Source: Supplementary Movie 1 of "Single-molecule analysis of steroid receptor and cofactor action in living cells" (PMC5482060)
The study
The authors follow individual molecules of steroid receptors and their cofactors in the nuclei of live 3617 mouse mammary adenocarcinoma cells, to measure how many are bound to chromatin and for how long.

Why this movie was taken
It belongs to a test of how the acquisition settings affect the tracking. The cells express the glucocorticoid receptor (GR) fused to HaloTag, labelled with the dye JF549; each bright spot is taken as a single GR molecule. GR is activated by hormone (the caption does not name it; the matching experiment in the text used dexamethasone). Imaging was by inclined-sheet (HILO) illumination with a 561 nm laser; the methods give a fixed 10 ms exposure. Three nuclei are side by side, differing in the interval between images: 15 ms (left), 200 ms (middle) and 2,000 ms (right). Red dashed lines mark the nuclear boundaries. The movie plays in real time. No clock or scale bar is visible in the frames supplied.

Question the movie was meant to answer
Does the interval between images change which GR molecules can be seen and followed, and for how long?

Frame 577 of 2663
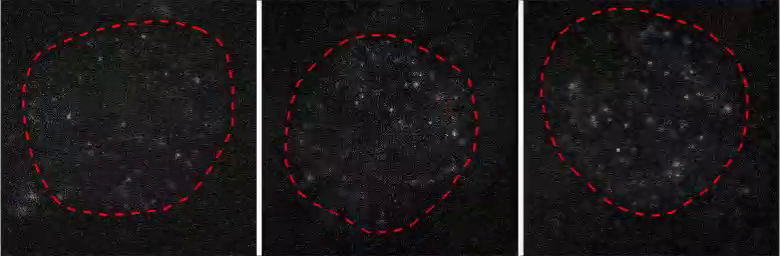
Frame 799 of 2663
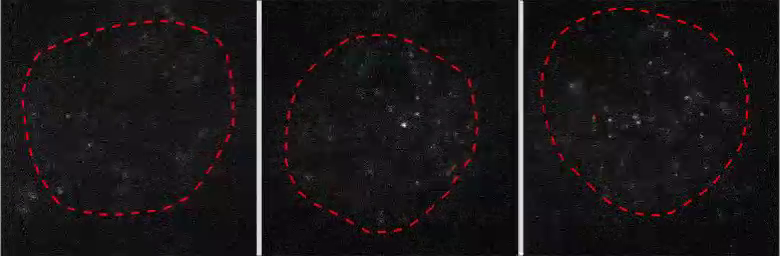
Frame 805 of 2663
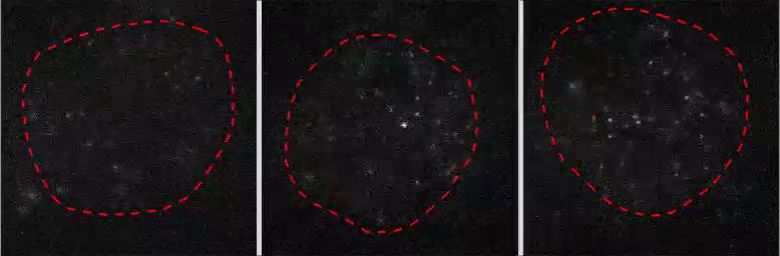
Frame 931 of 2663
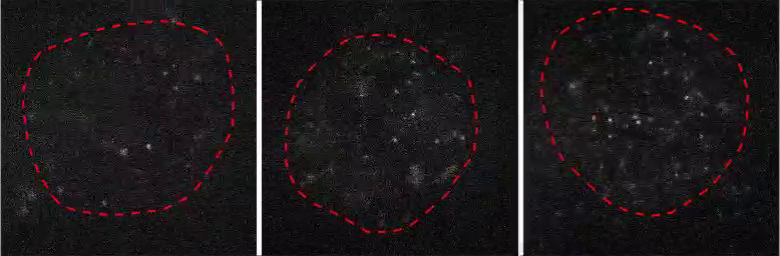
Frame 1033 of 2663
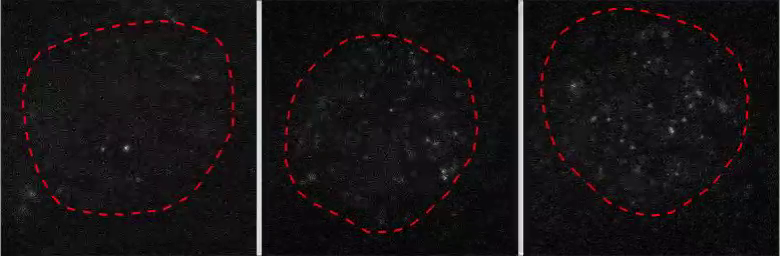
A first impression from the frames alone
A vacated GR site appears to be lit again at the same position about 5 s later. Seen: a spot visible by frame 577 and still present at 684, 760 and 799 is lost near frame 925. The bright, stationary spot of frames 1251-1276 appears at almost the same place in the nucleus. Weaker signal lies nearby at 1140, 1216, 1443 and 1671. The notes treated these as unrelated visits. Inference: a fresh receptor may bind the same chromatin site, the same receptor may rebind, or one bound receptor's dye may go dark and recover. The field is sparse by then, so a random coincidence is less likely, but it was not tested. If it is real re-occupancy, the dark gap measures how often one site is revisited. Positions were read by eye from small panels.

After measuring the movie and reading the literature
Late receptor lands beside, not on, old site
In the one nucleus and one event examined, a bright receptor spot that seemed to relight a vacated position actually stopped about 3 to 4 pixels away, so the movie gives no good evidence that one chromatin site was used twice.

The first reader saw one glucocorticoid receptor spot vanish and another light up about five seconds later at almost the same place, and suggested that one chromatin site was used twice. This is a single event in one nucleus. Tests that would identify the molecule, such as fixed-cell dark times and two-colour labelling, cannot be run here. Those that can be run count mostly against the claim.

Both spots are real. The old one is strong from frame 576, at (68.2, 115.6). The late one, in frames 1251-1271, is also strong and sits at (70.45, 117.9). The raw separation is 3.2-3.5 pixels. Five dim persistent sites show that the nucleus drifted slightly the other way in y, so correction makes the separation larger, 4.0-4.3 pixels. Bound spots followed without interruption seldom move that far: over 325 frames, seven of nine never reached 3.2 pixels, while two reached 3.7 and 5.9. Chromatin movement is therefore unlikely to explain the offset, but is not excluded.

The departure is also less clean than described. The old spot fades and broadens, with a residue until about frame 1030. The residue is nearer the new spot, 2.0 pixels raw and up to 2.9 corrected. The gap is then 3.3-4.9 seconds. Loss of focus would look like this, but that is inference.

The weak signals noted nearby are mobile. A mobile spot is also detected in the two samples before the fixed spot appears. It is tempting to read this as the receptor arriving, but such detections occur 17% of the time at this position, and only every fifth frame is available. The arrival is untested.

How surprising is a landing this near an old site? For one chosen point, 1.3%. With 30 vacated bright sites, the chance of at least one such landing is 34-56%. Choosing one case by eye is weak evidence. Nucleus-wide, the nulls disagree: 3 of 30 sites against 0.4-0.8 expected, but 12 of 28 visits against 9.2 in a conservative test, and 0 of 22 in the middle nucleus. Two other pairs are closer than this one, but were found after the fact.

A chance landing of another receptor is my preferred account, at about 75%. The paper analyses dwell time and bleaching, and I found no analysis of repeat visits in its text, Figs 1 and 3, Supplementary Table 1 or review file. GR binding and confinement are already described (PMC8967222). The re-occupancy claim is not supported and its interest is low.

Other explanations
1. A fresh or the same receptor re-occupied the same chromatin element: about 12%. For: 2 of 9 tracks moved at least 3.2 px; 3 of 30 vacated bright sites had a later bright visit within 3.45 px (expected 0.44-0.81, P 0.009-0.05); uniform and jitter nulls before removing fragments also gave an excess (9 of 14, expected 2.1-3.3, P up to 0.002). Against: corrected offset 4.0-4.3 px is exceeded by 1 of 9 tracks; after removing fragments, 12 of 28 against 9.2 expected, P=0.17; 0 of 22 in the middle nucleus. That null contains dim-site fragments and is conservative.
2. One stationary receptor's dye went dark and recovered: about 5%. For: PA-JF549, a related dye, blinks in a published assay with gaps (PMC7536177); the 556-571 dark interval could be a blink or a replacement. Against: the offset. No fixed-cell control.
3. The old molecule left focus and came back: about 6%. For: it broadens as it dims. Against: the offset, and full brightness returns within one 75 ms sample.
4. Codec artefact: about 2%. A large codec-like change falls at 1251, but the spot has a point-like profile (sigma about 1.2 px) and lasts five samples.

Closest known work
Nearest: PMC8967222 (opened by keyword), GR-Halo with JF549. Same receptor and dye, with chromatin-bound and confined fractions. Differs: it classifies tracks, and the passages read do not count revisits of one position. Left as new here: nothing established; only an untested pair count.
PMC4381973 (opened by keyword): Sox2 binding in enhancer clusters, rebinding inside clusters simulated, blinking considered. Same: repeated binding in one neighbourhood; differs: Sox2, many events.
PMC3954550 (opened by keyword): GR short and long immobilisation by single-molecule imaging and FRAP; no revisits in the passages read.
PMC7536177 (opened by keyword): PA-JF549 blinking; a rival, with a photoactivatable relative of the dye.
PMC11301680 (opened by keyword): loss and reappearance through z motion or photoswitching.
PMC4095940 (abstract in search only): P-TEFb oversamples its surroundings.

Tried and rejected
Drift by phase correlation disagreed between crops and was replaced by five persistent sites, whose own shifts differ (y -0.5 to -2.1 px). My earlier statement that such sites stay within 1-1.5 px over 576-1400 was too strong: episode means at (31.8,114.8) range over 3 px and at (59.5,191) about 3 px. My earlier claim that the spot was seen moving in is withdrawn as untested. Uniform and jitter nulls on unmerged tracks gave an excess that vanished in a check and partly returned with bright transients. Positive control: dim persistent sites re-detect in place, 58 of 89 late episodes against 8-9 expected. One script failed.

